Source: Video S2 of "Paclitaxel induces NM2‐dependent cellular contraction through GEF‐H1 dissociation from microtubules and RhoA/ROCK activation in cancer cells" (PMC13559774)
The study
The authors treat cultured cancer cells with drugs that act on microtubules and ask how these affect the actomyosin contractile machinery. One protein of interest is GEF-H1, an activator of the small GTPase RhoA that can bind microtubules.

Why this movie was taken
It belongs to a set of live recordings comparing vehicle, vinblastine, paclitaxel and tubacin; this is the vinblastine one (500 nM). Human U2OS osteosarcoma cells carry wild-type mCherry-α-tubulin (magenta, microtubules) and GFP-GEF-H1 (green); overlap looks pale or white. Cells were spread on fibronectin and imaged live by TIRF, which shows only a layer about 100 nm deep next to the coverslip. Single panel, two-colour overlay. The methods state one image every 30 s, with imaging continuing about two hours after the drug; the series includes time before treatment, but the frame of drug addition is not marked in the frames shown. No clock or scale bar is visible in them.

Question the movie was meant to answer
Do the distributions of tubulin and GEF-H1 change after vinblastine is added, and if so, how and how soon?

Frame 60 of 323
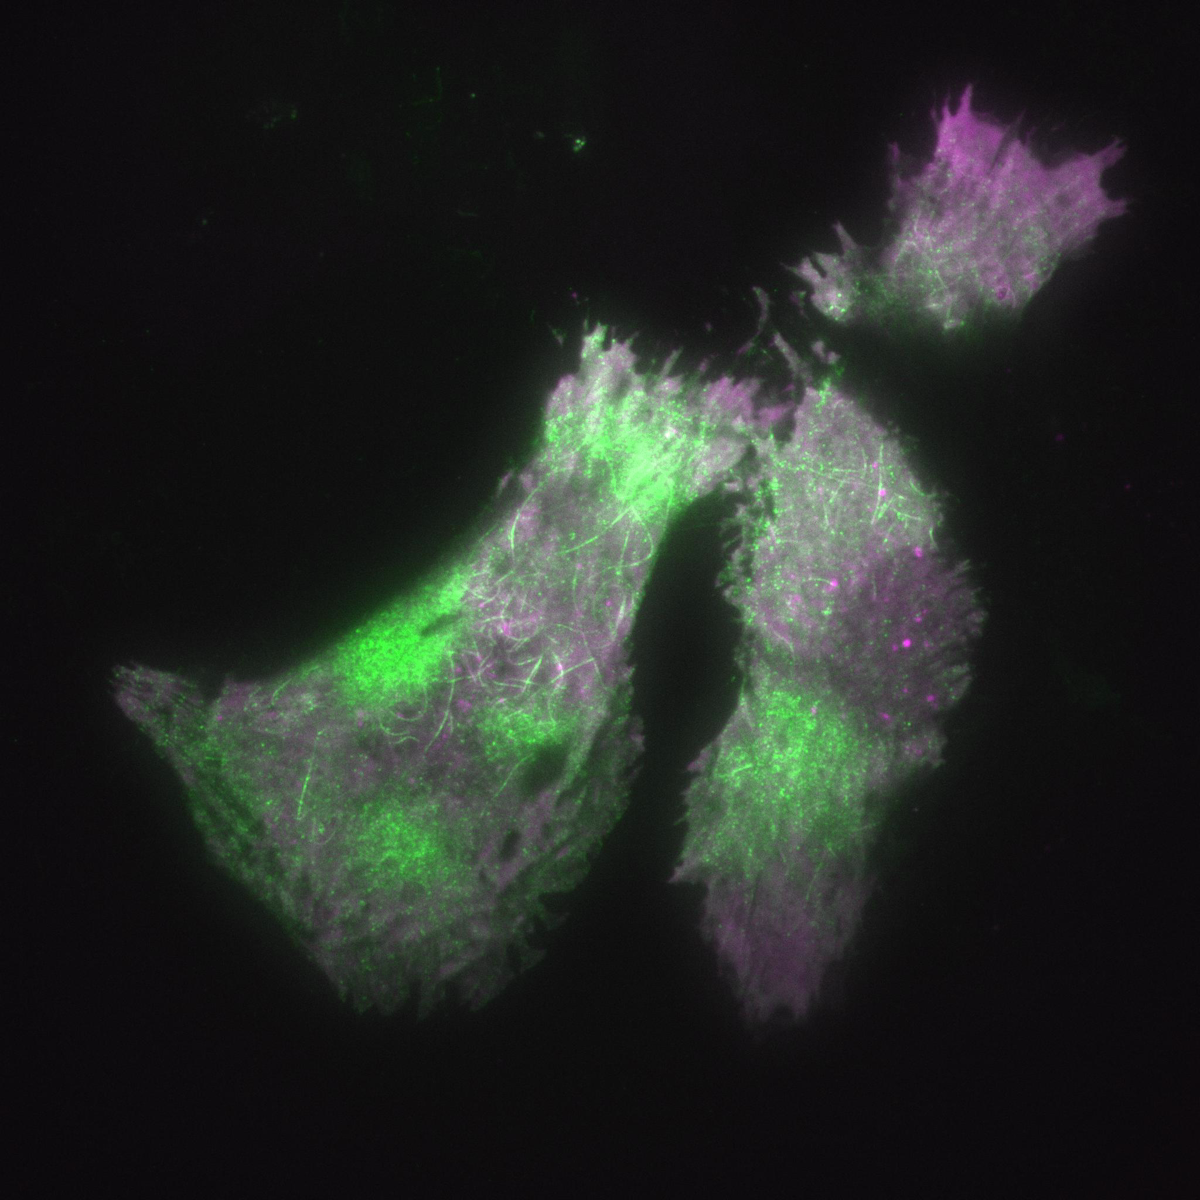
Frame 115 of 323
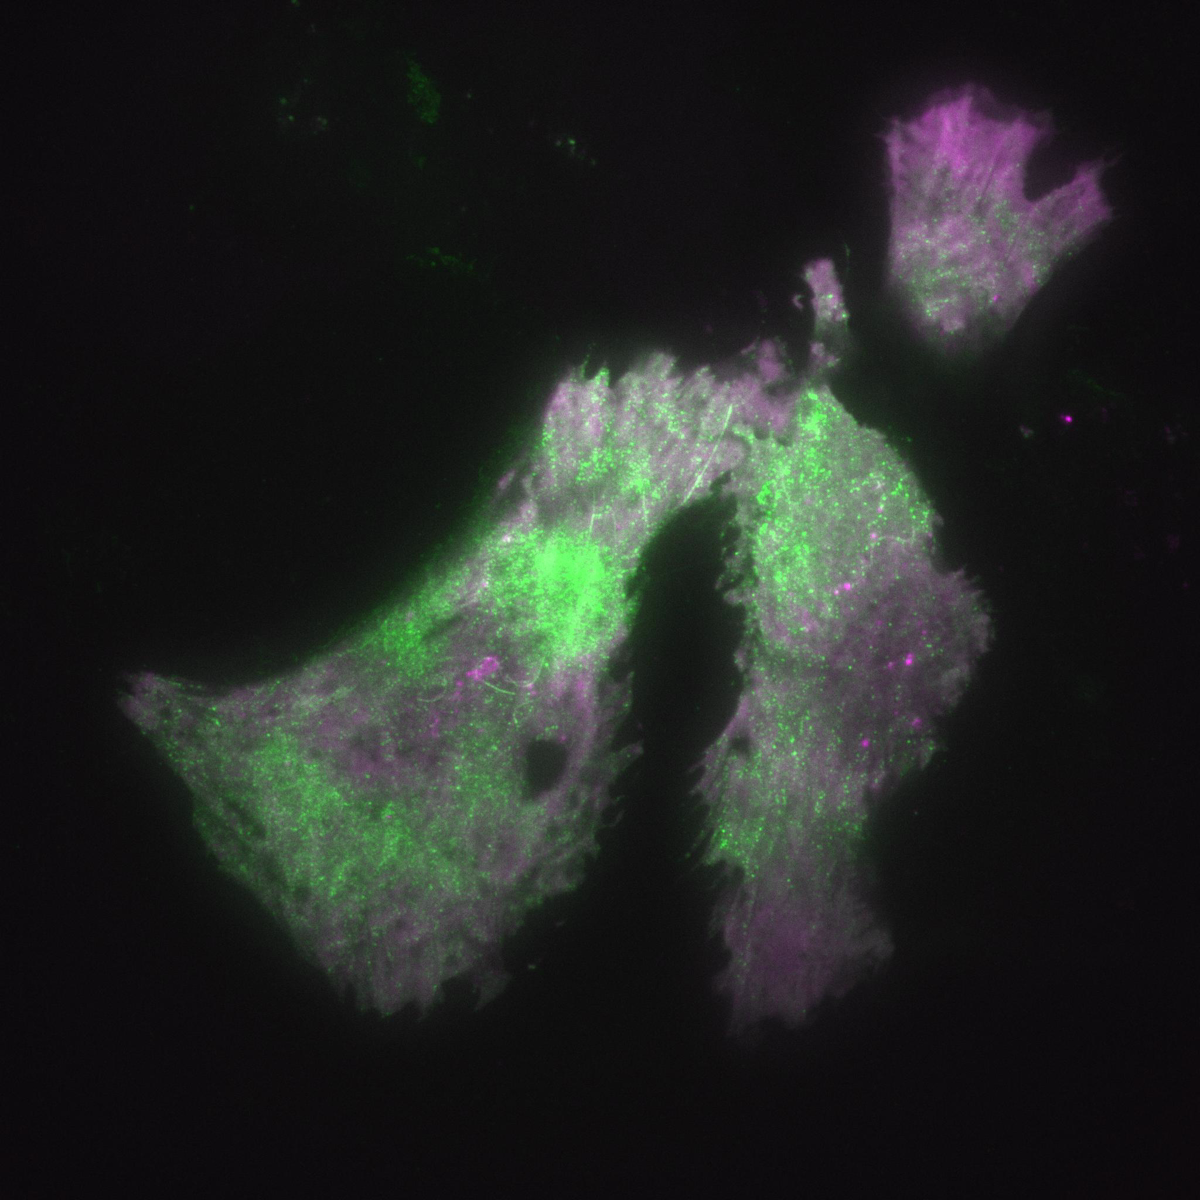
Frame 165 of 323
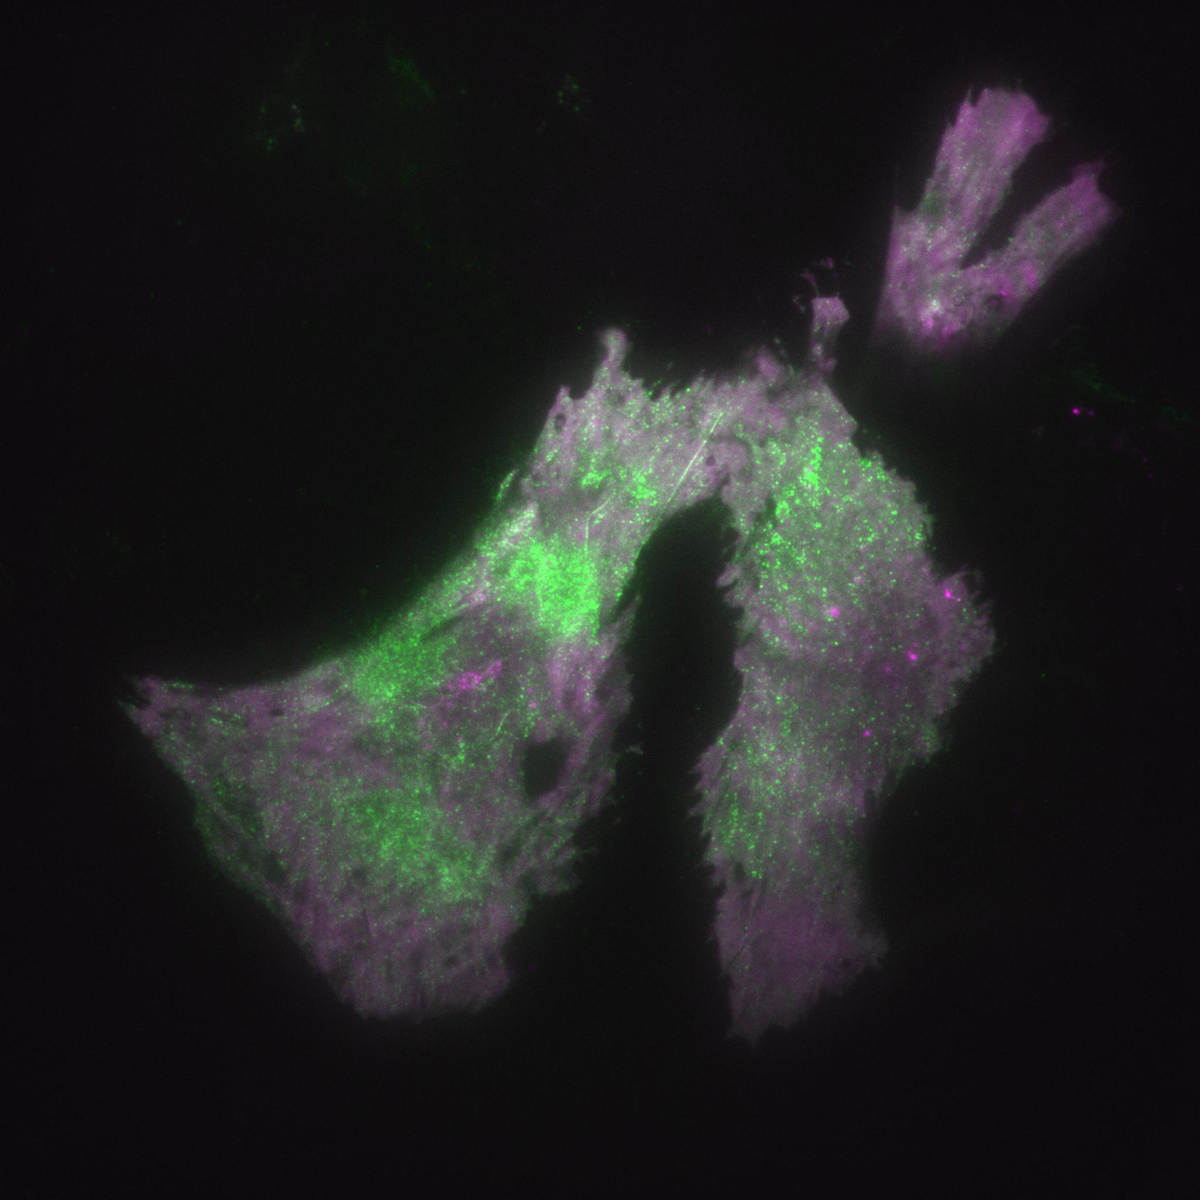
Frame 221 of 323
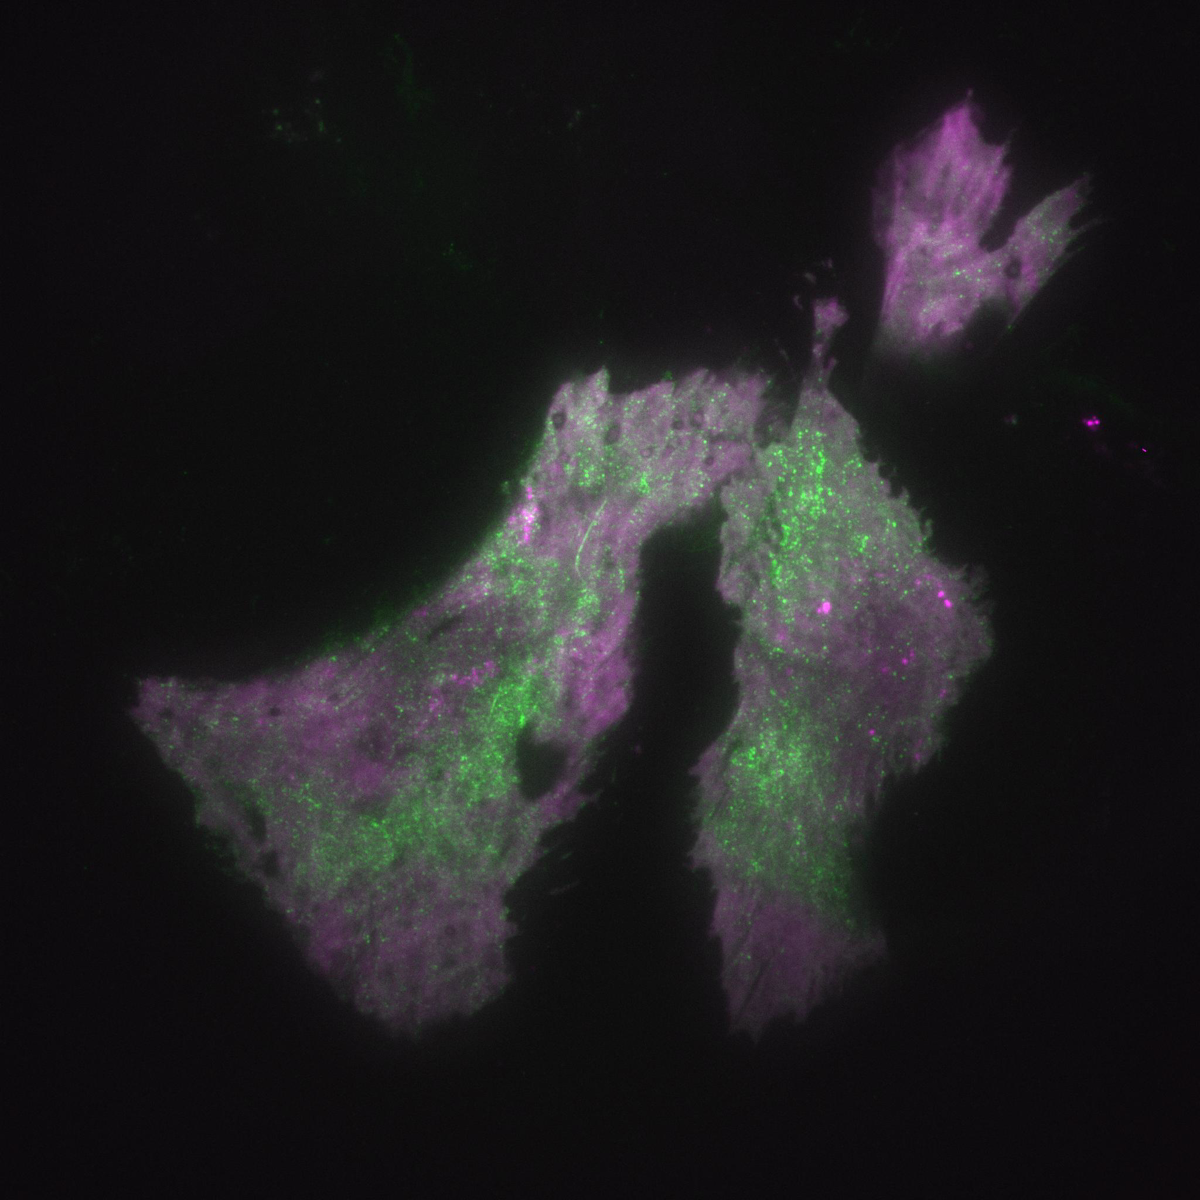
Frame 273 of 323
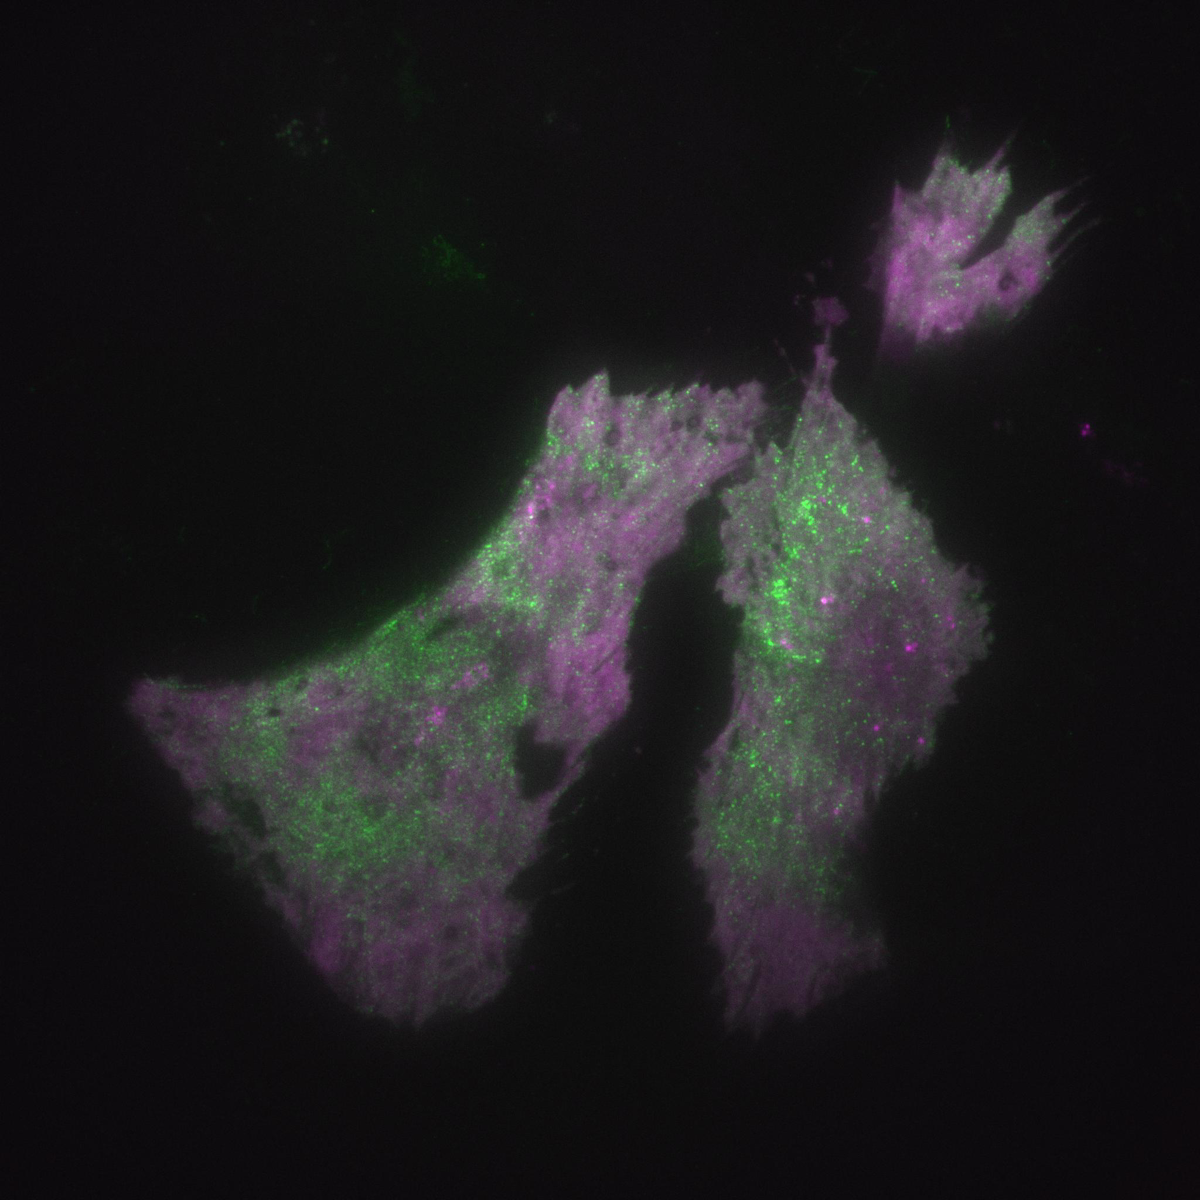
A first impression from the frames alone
Pulse tempo drifts in opposite directions in neighbouring cells. The kymograph stripes in the left cell's arm become more closely spaced: about 3 min apart at first, under 2 min around frame 129 and about 1 min late. In the notes the central cell's upper part slows from about 1.5 min to 2-2.5 min over a similar time. Both cells have the same drug, medium and illumination, so a shared cause such as drug level or bleaching does not easily explain opposite drifts. Free GEF-H1 level, myosin feedback or tension probably differs between them. The late 1 min period lies at the limit of 30 s sampling, so it may hide a still faster rhythm.

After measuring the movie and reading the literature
Opposite pulse drifts: probably a slow-camera illusion
In one movie, two neighbouring drug-treated cells seem to change pulse tempo in opposite directions, but one picture every 30 s is probably too slow for the central cell, whose red-green timing looks reversed like a wagon wheel on film, so its apparent slowing cannot be taken as real.

What cannot be done here comes first: only faster imaging would settle the question, and everything below rests on one left and one central cell in one movie.

When vinblastine dissolves microtubules, GEF-H1 leaves them and begins to flash at the cell base. As sampled, the first reader was right: the left waist quickens from about 3 min to 1.0 min, while upper central intervals lengthen from 1.3 to 2.9 min.

A rhythm faster than one per minute, photographed every 30 s, is recorded as a slower one running backwards, so a cell speeding up past that limit appears to slow. The order of two linked signals can reveal this. The mCherry channel carries a weak modulation at the GFP rhythm. In the left arm its phase stays near +125 degrees while frequency nearly triples, positive in 12 of 16 windows, at the limit in 3 and negative in the last. In the central cell it is the mirror image: 16 of 16 upper windows and 13 of 15 lower windows negative, two at the limit, none positive. Bleed-through or channel delay cannot do this, as both cells share each exposure.

Keeping every second frame of the left arm moved its frequency to the predicted false value and flipped its phase in 10 of 10 subsets; the waist then appeared to slow while truly accelerating. The left cell also flips on its own at the end. That stretch is short and contains a jump at frames 309-311, found on rechecking; the flip survives its removal. 

Evidence against: the broadband statistic for the late flip passes its null in the body but not the arm, and late central values also miss it; pulse shape gave no support; the central cell was never caught crossing the limit. Late central rhythm is broad, so skipped beats may contribute. I put aliasing at about 80% and real opposite drift at about 12%.

Seen: a real difference in phase between the cells, and a partly stepwise shortening in the left cell, a faster region taking over the arm near frame 180. Inferred: sub-minute periods, central about 46 to 38 s. Untested: the cause.

Pulses recur irregularly in paclitaxel and were not detected in DMSO or tubacin with wild-type tubulin. The source text searched reports GEF-H1 release, not pulsing; no figure could be opened. Pulses after GEF-H1 release in U2OS are known (Kamps 2020, PMC7710677); only the progressive shortening may be new.

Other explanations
1. Real opposite drift: ~12%. Would need a central red-green phase that is by chance the mirror of its neighbour's, and a left cell that changes its own phase at the sampling limit. For it: central amplitude falls and intervals become irregular (CV ~0.2 to 0.3-0.55). 
2. Skipped beats or loss of rhythm in the central cell late: ~30% as an added contributor, compatible with aliasing. 
3. Bleaching, focus or illumination: <3% for the long trends; the cells differ within the same frames and the top-right cell does not pulse. The frame 309-311 jump is a real artefact but does not drive the result. 
4. GFP bleed-through or channel delay: <3%; bleed-through is in phase, and a delay is shared by both cells. 
5. For the left cell's speeding-up: takeover by its own faster region plus gradual acceleration (period maps) is seen; free GEF-H1, tension or myosin as the cause is untested.

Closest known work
Nearest opened: PMC7710677 (Kamps 2020). Same: U2OS, TIRF, pulses and waves after nocodazole frees GEF-H1 or with GEF-H1 C53R; dynamics depend on GEF-H1 level; filmed at 12-20 frames/min, interval variability at 3 frames/min. Differs: other drug, and passages read do not follow tempo for two hours or compare neighbours. Left as new: only the progressive shortening of the period in one vinblastine-treated cell. 
PMC13646499 (opened): GEF-H1 C53R pulses in U2OS at 7.5 frames/min; cites Graessl 2017 for GEF-H1-Rho lag <3 s and myosin ~40 s later; no drift in passages read. Graessl 2017 itself was not found and not opened. 
PMC11966648 (opened): model, stable-oscillating-stable with GEF-H1 total; no live data on drift. 
PMC4847568 (opened): review, Rho activity fluctuates over tens of seconds.

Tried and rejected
Went against or gave no support: waveform time-reversal test, no consistent sign; search for the central cell crossing the limit at onset, not seen, with the lower part already at 0.9-1.0 cycles/min and phase negative or 180 deg by fr 33-45 and upper-part coherence low until ~fr 45; broadband signed statistic not above its null in late arm, late central regions, arm fr 120-160 and body fr 160-200. Shift null: a single window reaches coherence 0.82 by chance, with wandering phase, so single windows are not used as proof. Unfolded central frequency is not monotonic (46 to 52 to 38 s; upper rho 0.56, lower 0.77). Peak counting cannot see periods under 60 s. S3 PTXL phase is mostly negative after the drug, coherence mainly 0.3-0.7, with exceptions (+147 to +154 deg in the bottom region near the limit, +56 deg in the top at coherence 0.12), so aliasing there is not claimed.

